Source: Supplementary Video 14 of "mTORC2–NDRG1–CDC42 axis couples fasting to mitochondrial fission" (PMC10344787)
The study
The authors examine how fasting and lipid availability affect mTORC2 signalling in mouse liver and cultured cells, and whether mTORC2, its target NDRG1 and the small GTPase CDC42 have a role in mitochondrial dynamics.

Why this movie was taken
It is the wild-type half of a pair; the companion movie shows the CDC42 Thr17Asn mutant, expected to be mainly GDP-bound. The cell, apparently an NIH3T3 mouse fibroblast (the legend says only "cells"), expresses mCherry-tagged wild-type CDC42 (red, labelled "Cdc42 WT"). Mitochondria are stained with MitoTracker Green (green), by the general method for 30 min in serum-free medium before imaging. Single-plane confocal images, 63x objective, one panel with both channels merged. A thin white box marks a region of interest. 12 frames; the methods give one frame per 27 s for simultaneous dual-channel imaging, but no clock or scale bar is visible in the frames supplied.

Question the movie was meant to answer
Where is wild-type CDC42 relative to mitochondria over time, and what, if anything, happens to mitochondria it contacts, especially in the boxed region?

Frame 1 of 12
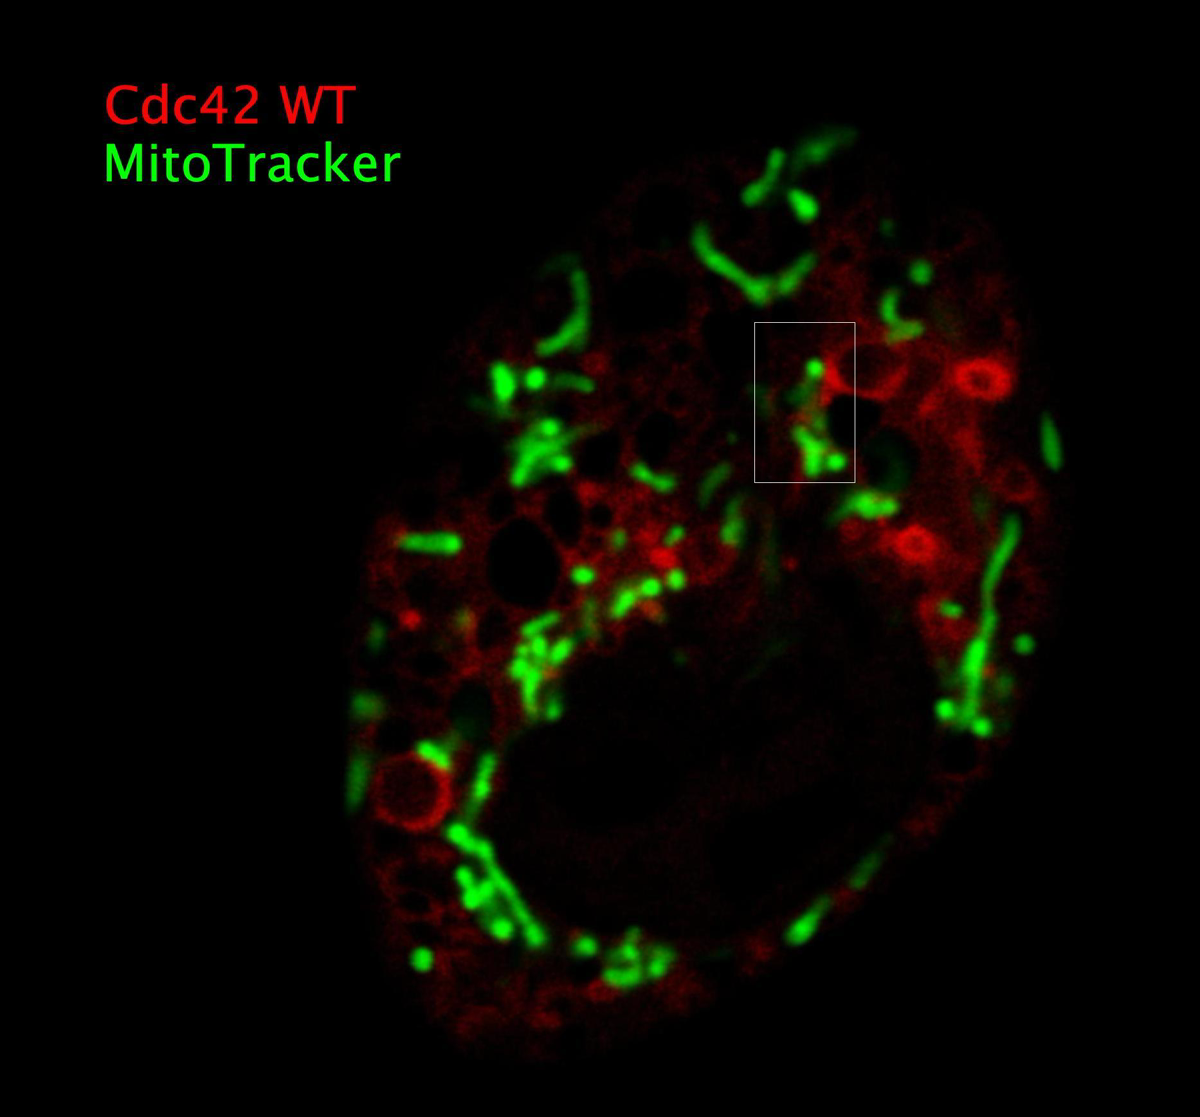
CDC42 is a small GTPase that switches between GDP-bound and GTP-bound forms. Its lipid tail lets it sit on membranes, while GDI can extract it into the cytosol; when active, it recruits effectors that remodel actin and steer membrane traffic. Mitochondria continually fuse and divide, and in other cells ER and actin help constrict them before DRP1 cuts. The experiment asks whether CDC42, placed here with mTORC2 and NDRG1, meets mitochondria where they divide.

At the start, the cell's mitochondria are mostly separate rods and dots with a few longer tubules, many gathered along the large dark nucleus. The population is thus already fairly fragmented, although a single optical plane also cuts continuous tubules into apparent pieces. Tagged CDC42 is largely absent from the nucleus. It fills the cytoplasm as a faint mesh between unlabelled round compartments (vacuoles or lipid droplets, unidentified here) and is concentrated on patches and the rims of several vesicles, probably endosomal or macropinocytic, perhaps enhanced by overexpression.

Some mitochondria already abut these membranes: one lies against a large CDC42-rimmed vesicle beside the nucleus, and the boxed cluster borders another. This shows proximity at light-microscope resolution; neither tethering nor division can be judged yet.

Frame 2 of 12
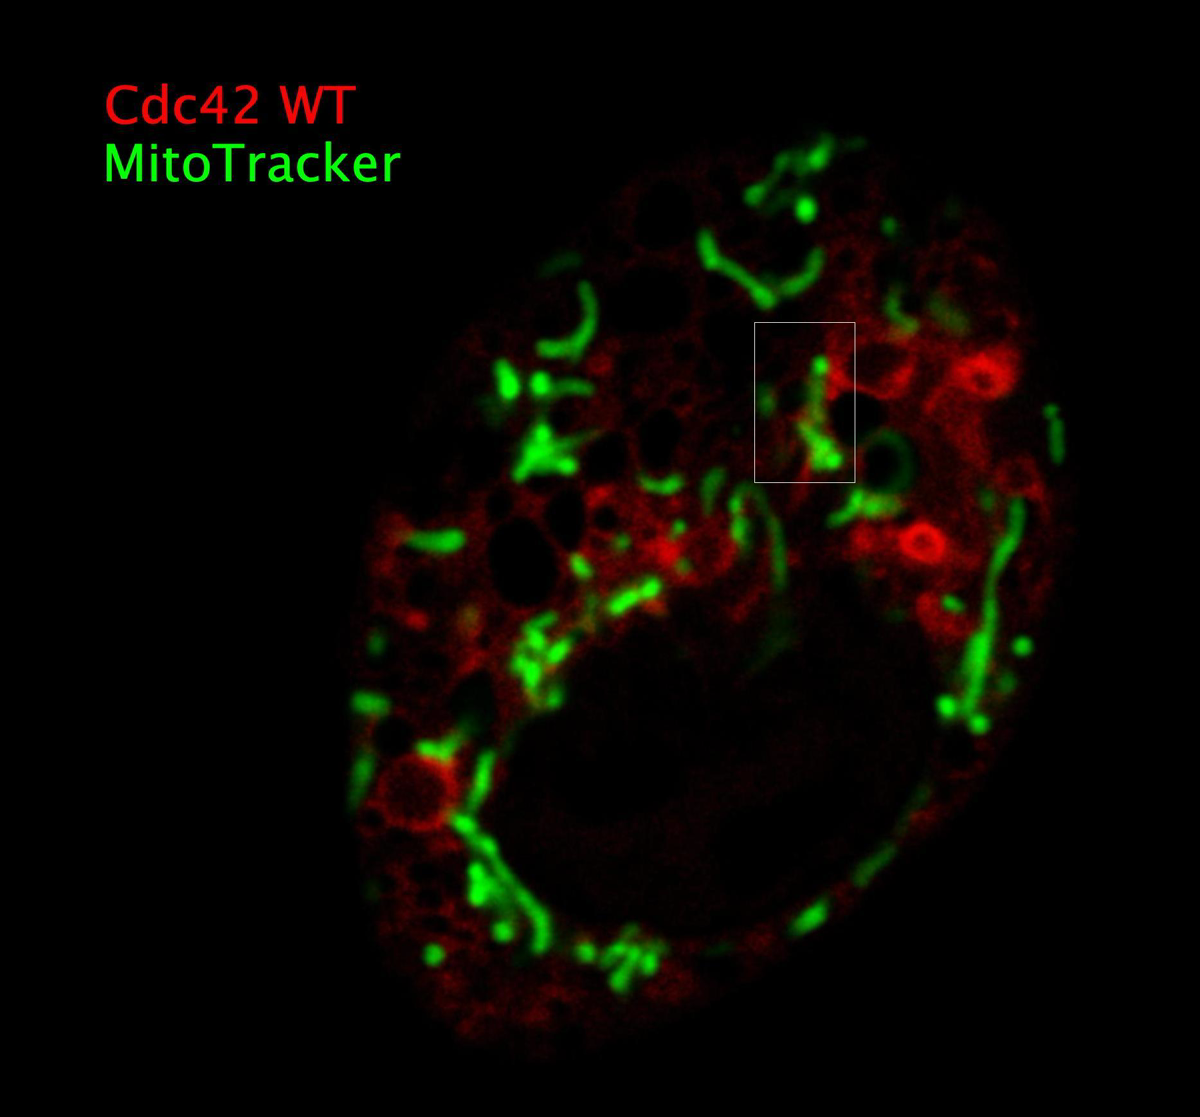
The boxed mitochondria have shifted from a bead and a lower cluster with only faint signal between them to an almost continuous tubule, its upper end still against the CDC42-rich edge of the neighbouring vesicle. Contact with CDC42 membrane has therefore not been followed by a cut. This is probably not fusion either: the faint link was already there, and a hairpin tubule above the nucleus and a mitochondrial arc around a dark compartment have also brightened, so tubules are moving into the optical plane. Some of the fragmentation noted at the start was thus an effect of the section.

CDC42 stays on the same large vesicles, but it is redistributing on the one beside the nucleus: the rim has grown denser next to the mitochondrial cap and fainter on the far side. The vesicle may be gathering CDC42 there, or another membrane may be arriving at that point. The capping mitochondrion remains in place, which is compatible with tethering, but crowding between vacuole-like compartments could equally hold it there.

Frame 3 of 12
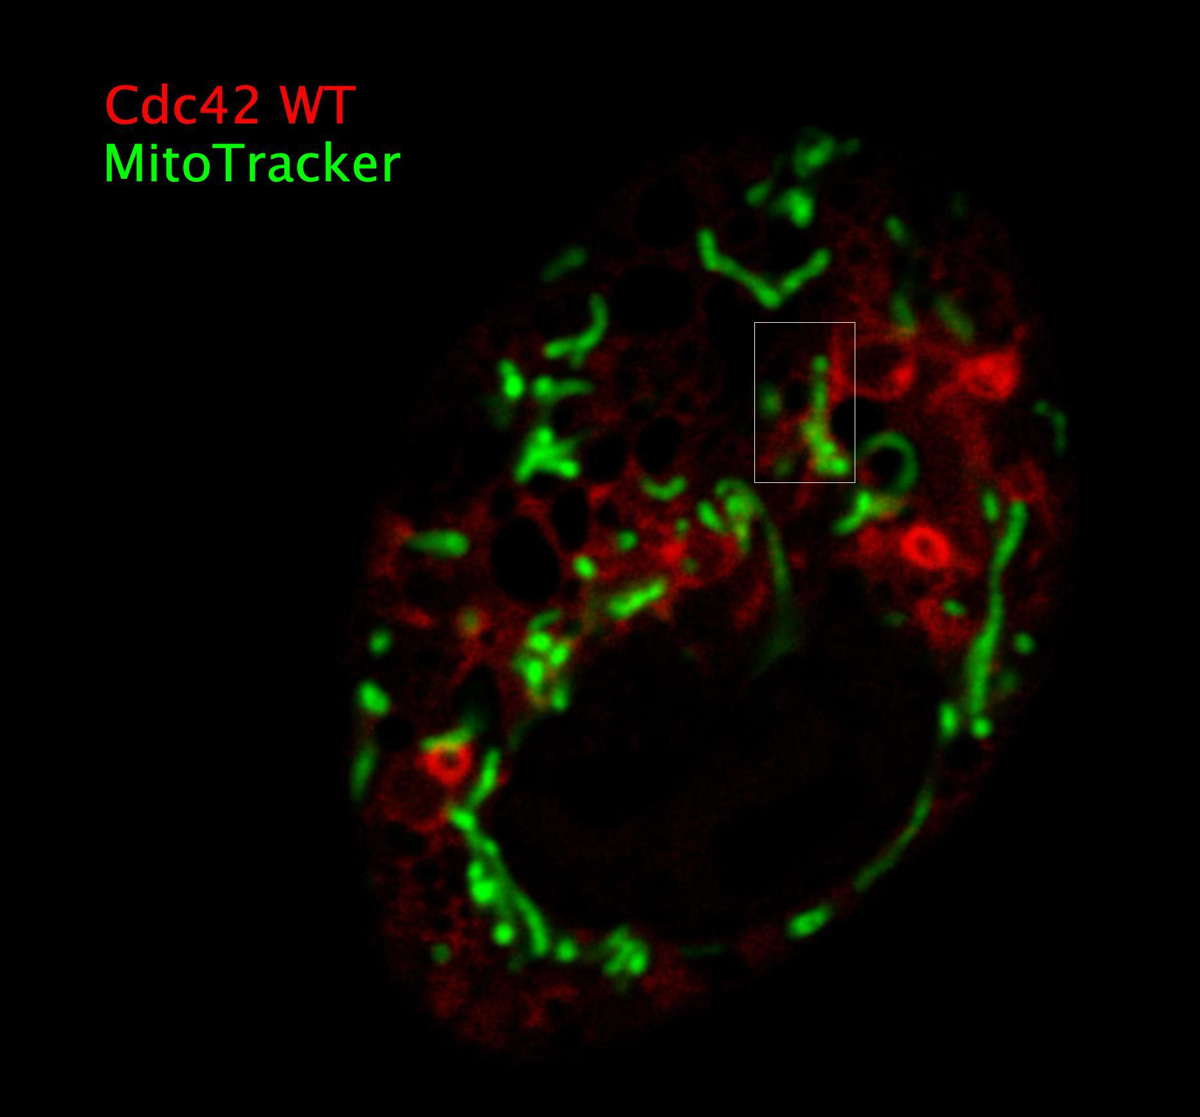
CDC42 membranes have reorganised within one interval at the large vesicle beside the nucleus: a small, intense CDC42 ring now sits between that vesicle and its mitochondrial cap, at the part of the rim that had just grown denser, while the rest of the larger rim has dimmed but is still visible. It could be an endosome that docked there, membrane budded or drawn from the big vesicle, or a compartment that moved into the plane; the earlier local build-up leans slightly toward a process at that rim, without proving it. The mitochondrion stays put and uncut, now overlapping the new ring's edge.

The boxed mitochondrion remains a single tubule, with a slimmer upper half and a rounded tip. CDC42-rich membrane runs beside that upper part, and fainter strands flank its base. Narrowing might precede division, but stretching or tilt could also produce it. Elsewhere a thin mitochondrion now traces more of the nuclear edge and the arc around a dark compartment is clearer, again consistent with tubules entering the plane rather than fusion.

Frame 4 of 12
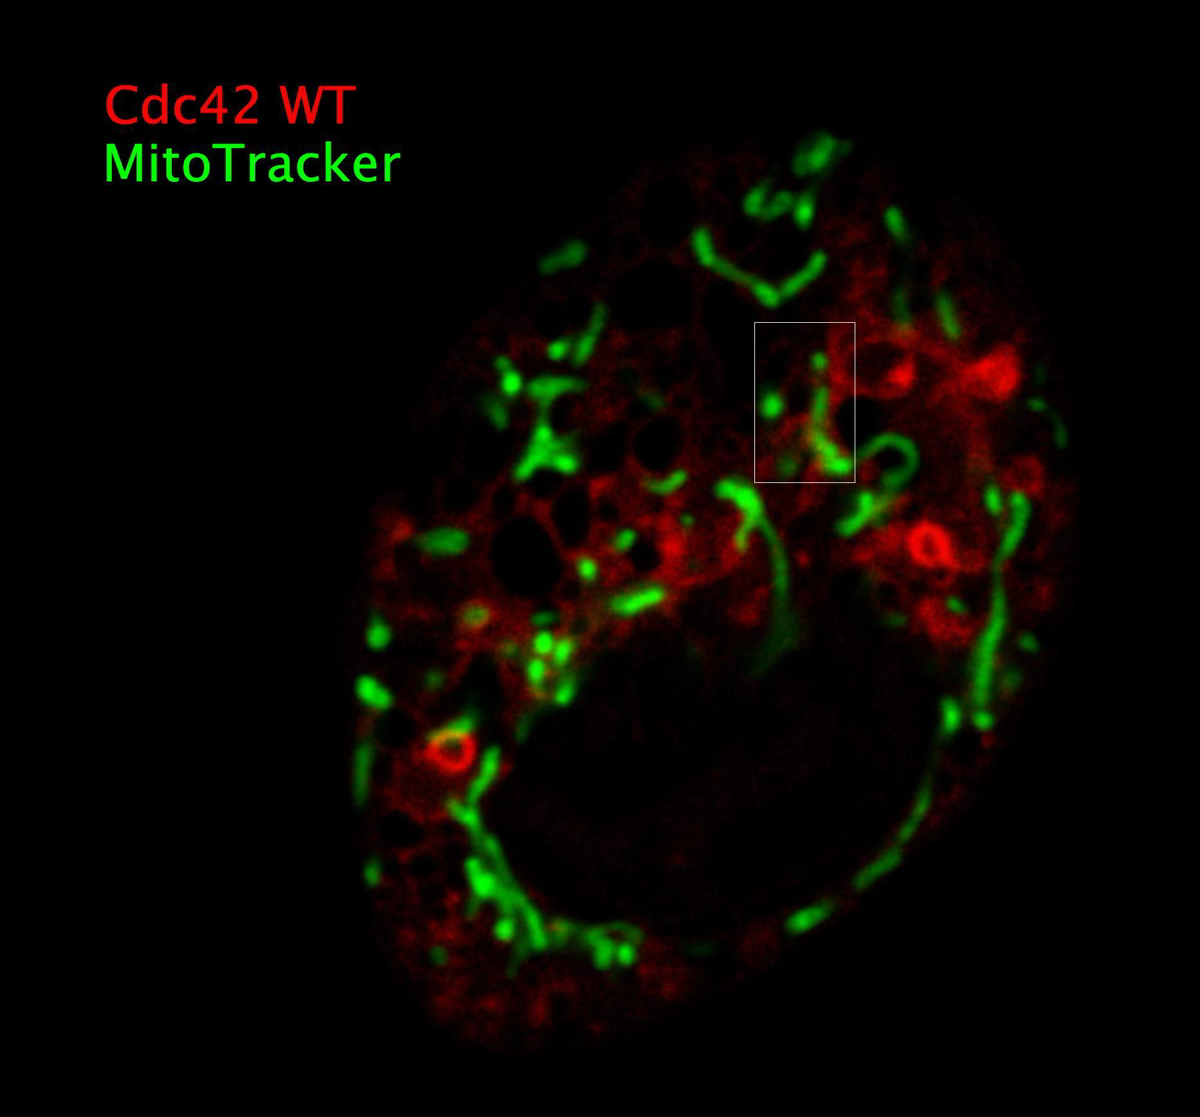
The boxed mitochondrion may be starting to divide: its rounded tip is now a separate-looking bead, with a dim gap between it and the tubule below, beside the CDC42-rich edge of the neighbouring vesicle. The narrowing noted in the last frame lends this some weight. However, a bead with only faint signal beneath it was also present at the start, so the tubule may simply have dipped out of plane again.

CDC42 contact is not obviously required for such breaks. In the upper cytoplasm, where CDC42 is only a faint mesh, a curved mitochondrion now appears as a rod and a dot. Nearby, a branched mitochondrion seems joined to the rod above it, by fusion or overlap.

The small CDC42 ring beside the nucleus persists, slightly larger, with its mitochondrial cap draped over the edge. It is therefore a lasting compartment rather than a passing one, but this mitochondrion remains uncut despite the sustained apposition.

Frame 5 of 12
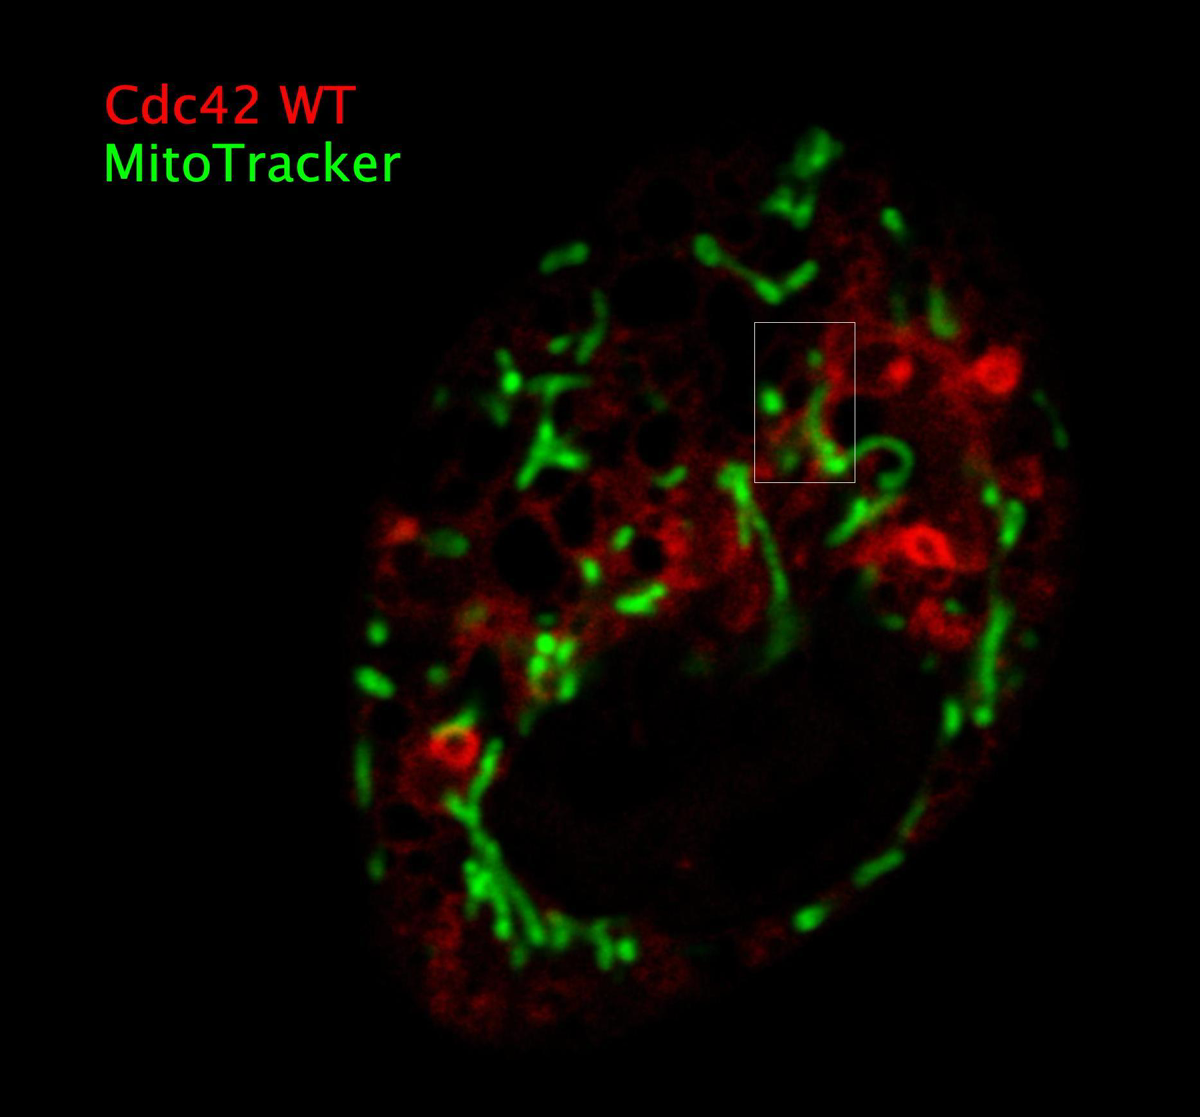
The boxed mitochondrion still looks divided: the small upper bead and the tubule below stay separated by a dim gap beside the CDC42-rich vesicle edge. A gap lasting two frames is compatible with division, though the bead is also smaller and dimmer, so it may be tilting away. At its other end the same tubule now runs continuously into the mitochondrial arc around the dark compartment. This could be fusion, but the arc has been rising into the plane for several frames, so the join was probably already there.

The long mitochondrion along the opposite side of the nucleus has drawn out into a thin, faint middle about a tenth as bright as the thick segments it joins, by stretching, early constriction or tilt. CDC42 on the waist itself is no stronger than the general mesh, but the tail of a CDC42-rich patch ends right beside it, so this is a candidate for a CDC42-associated constriction. The branched mitochondrion keeps its slender link to the rod above, which makes a real connection likelier than chance overlap.

CDC42 membranes remain pliable: one ring has flattened beside that extended patch, and the small ring near the nucleus has a narrower lumen. Its mitochondrial cap is still uncut, so apposition alone does not guarantee division on this timescale.

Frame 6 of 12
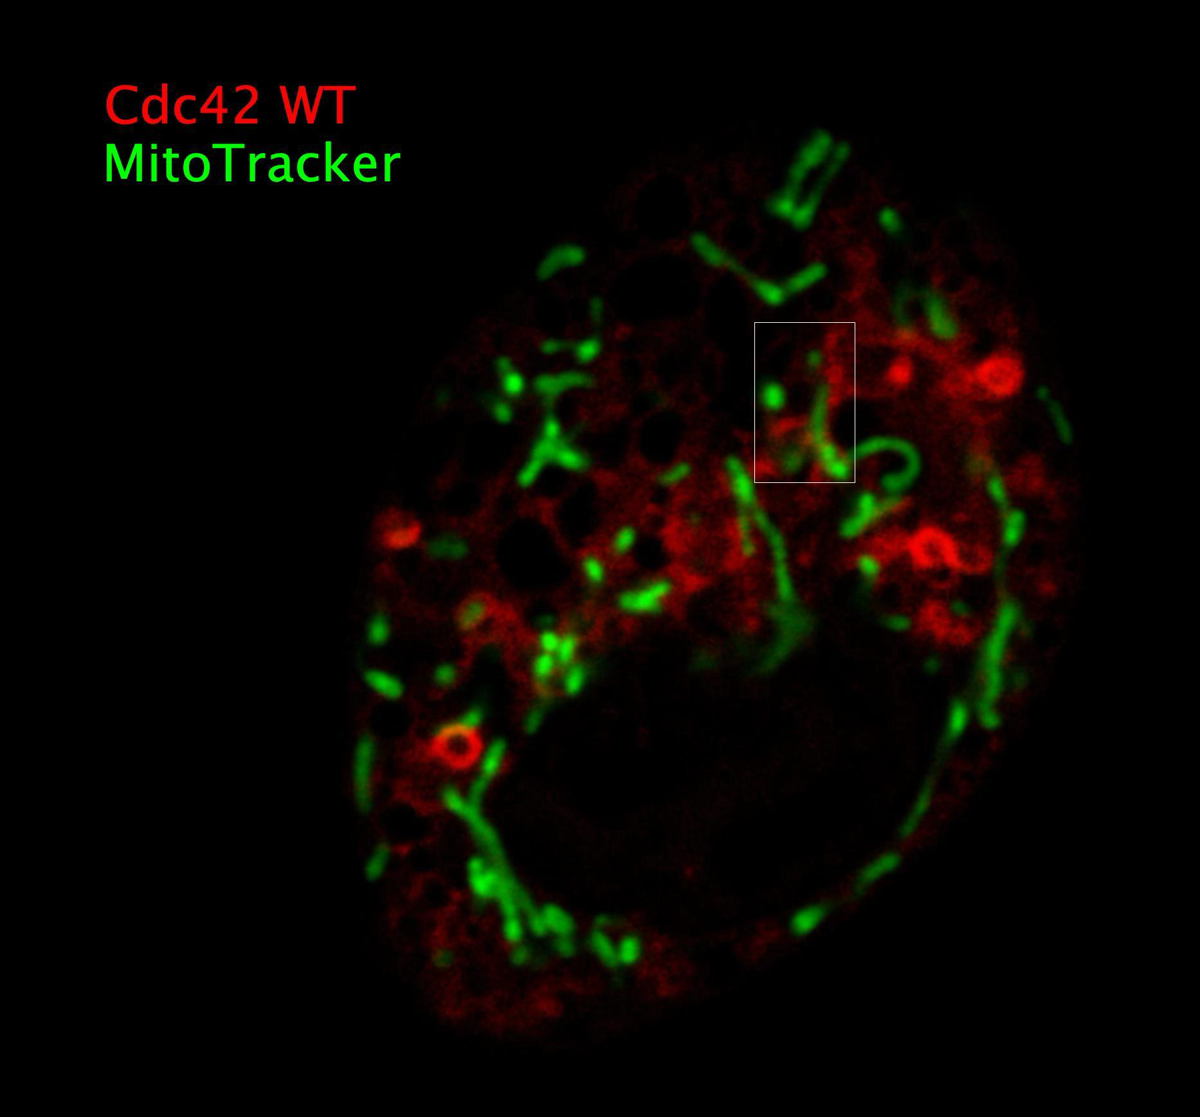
The boxed mitochondrion keeps its gap for a third frame, with the dim bead still beside CDC42-rich membrane. The bead has not moved away but keeps fading in place while the tubule does not, so sinking out of the plane explains it at least as well as division.

Another break appears where CDC42 is weak: beneath the nucleus, the bundle of mitochondria has lost its link to the small cluster beside it. This could be division, or overlapping organelles sliding apart. On the opposite side of the nucleus, the thinned middle still joins its two thicker segments and is slightly fuller, and farther along a thread now bridges a former gap. Stretching and movement into the plane therefore explain these better than imminent cutting.

CDC42 vesicles are changing shape: the flattened ring has rounded up, and the patch beside it now shows as a second ring, whose edge lies next to that thinned middle. The small ring near the nucleus has reopened its lumen, while its mitochondrial cap shows less in this plane but still touches the rim, without a visible cut.

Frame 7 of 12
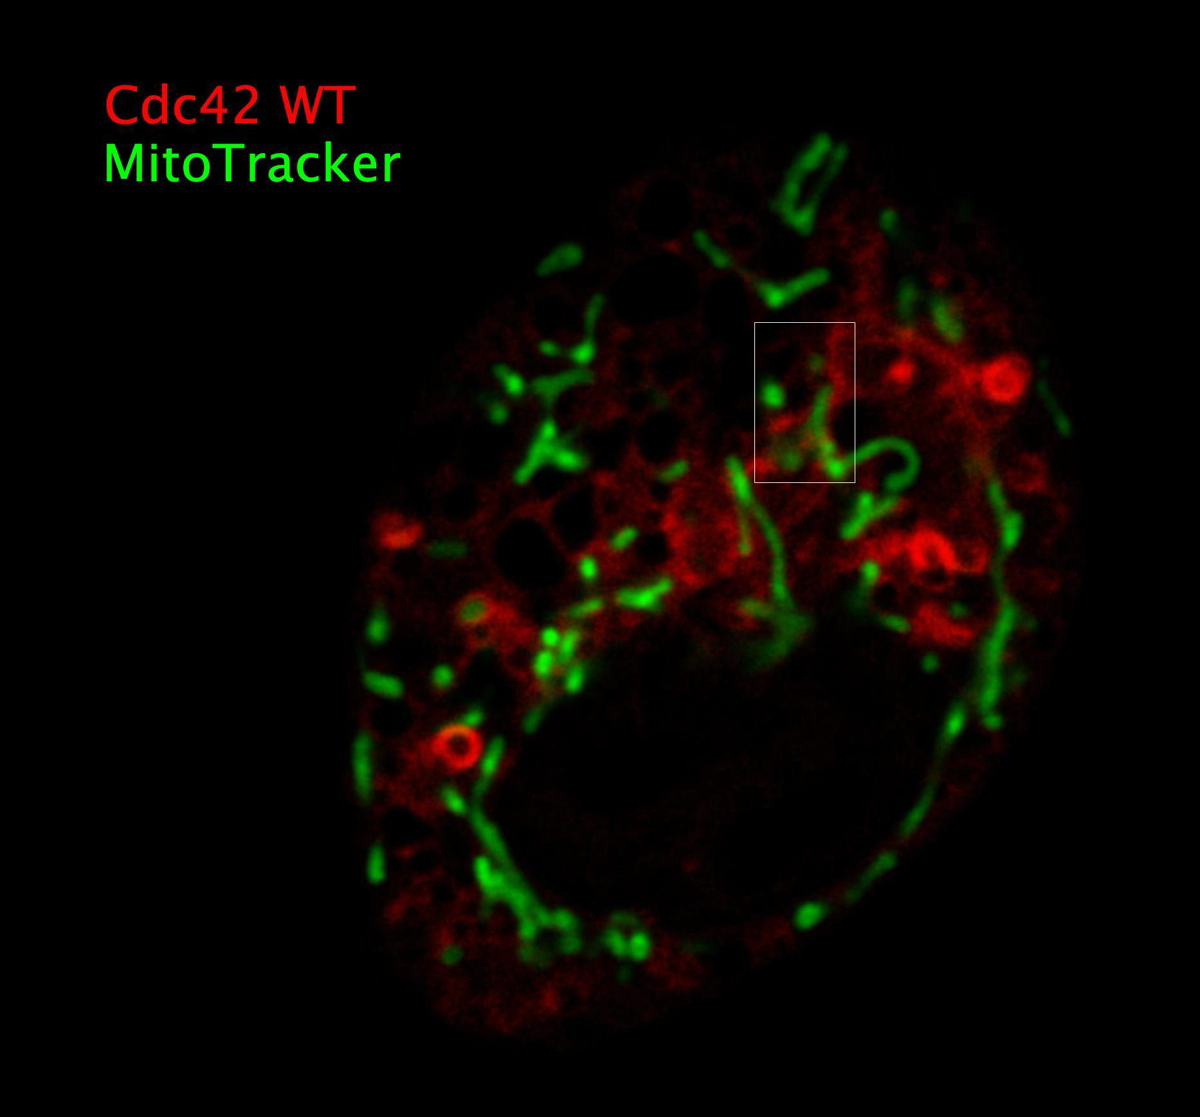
The forked mitochondrion beside the nucleus, just below the small CDC42 ring, is coming apart at its fork in this plane. Both arms met the shaft firmly before; now the outer one is a short stub whose joint is less than half as bright as the shaft, while the inner arm still runs in through a joint that has faded just as much. Division of the outer arm would fit, as would two overlapping tubules sliding apart, but because both joints faded together, the junction may simply be dipping out of the plane. CDC42 is below the general mesh level there, and the ring does not touch the break.

In the box, the upper bead stays dim and separate. The lower tubule has a slightly fainter stretch where CDC42 signal overlaps it, but that stretch is no fainter than one interval ago, so it does not mark a new constriction. The bent mitochondrion in the CDC42-poor upper cytoplasm has also thinned, one limb now being about a fifth as bright as its ends, so thinning is not confined to CDC42-rich sites.

The small CDC42 ring persists with its mitochondrial cap still touching.

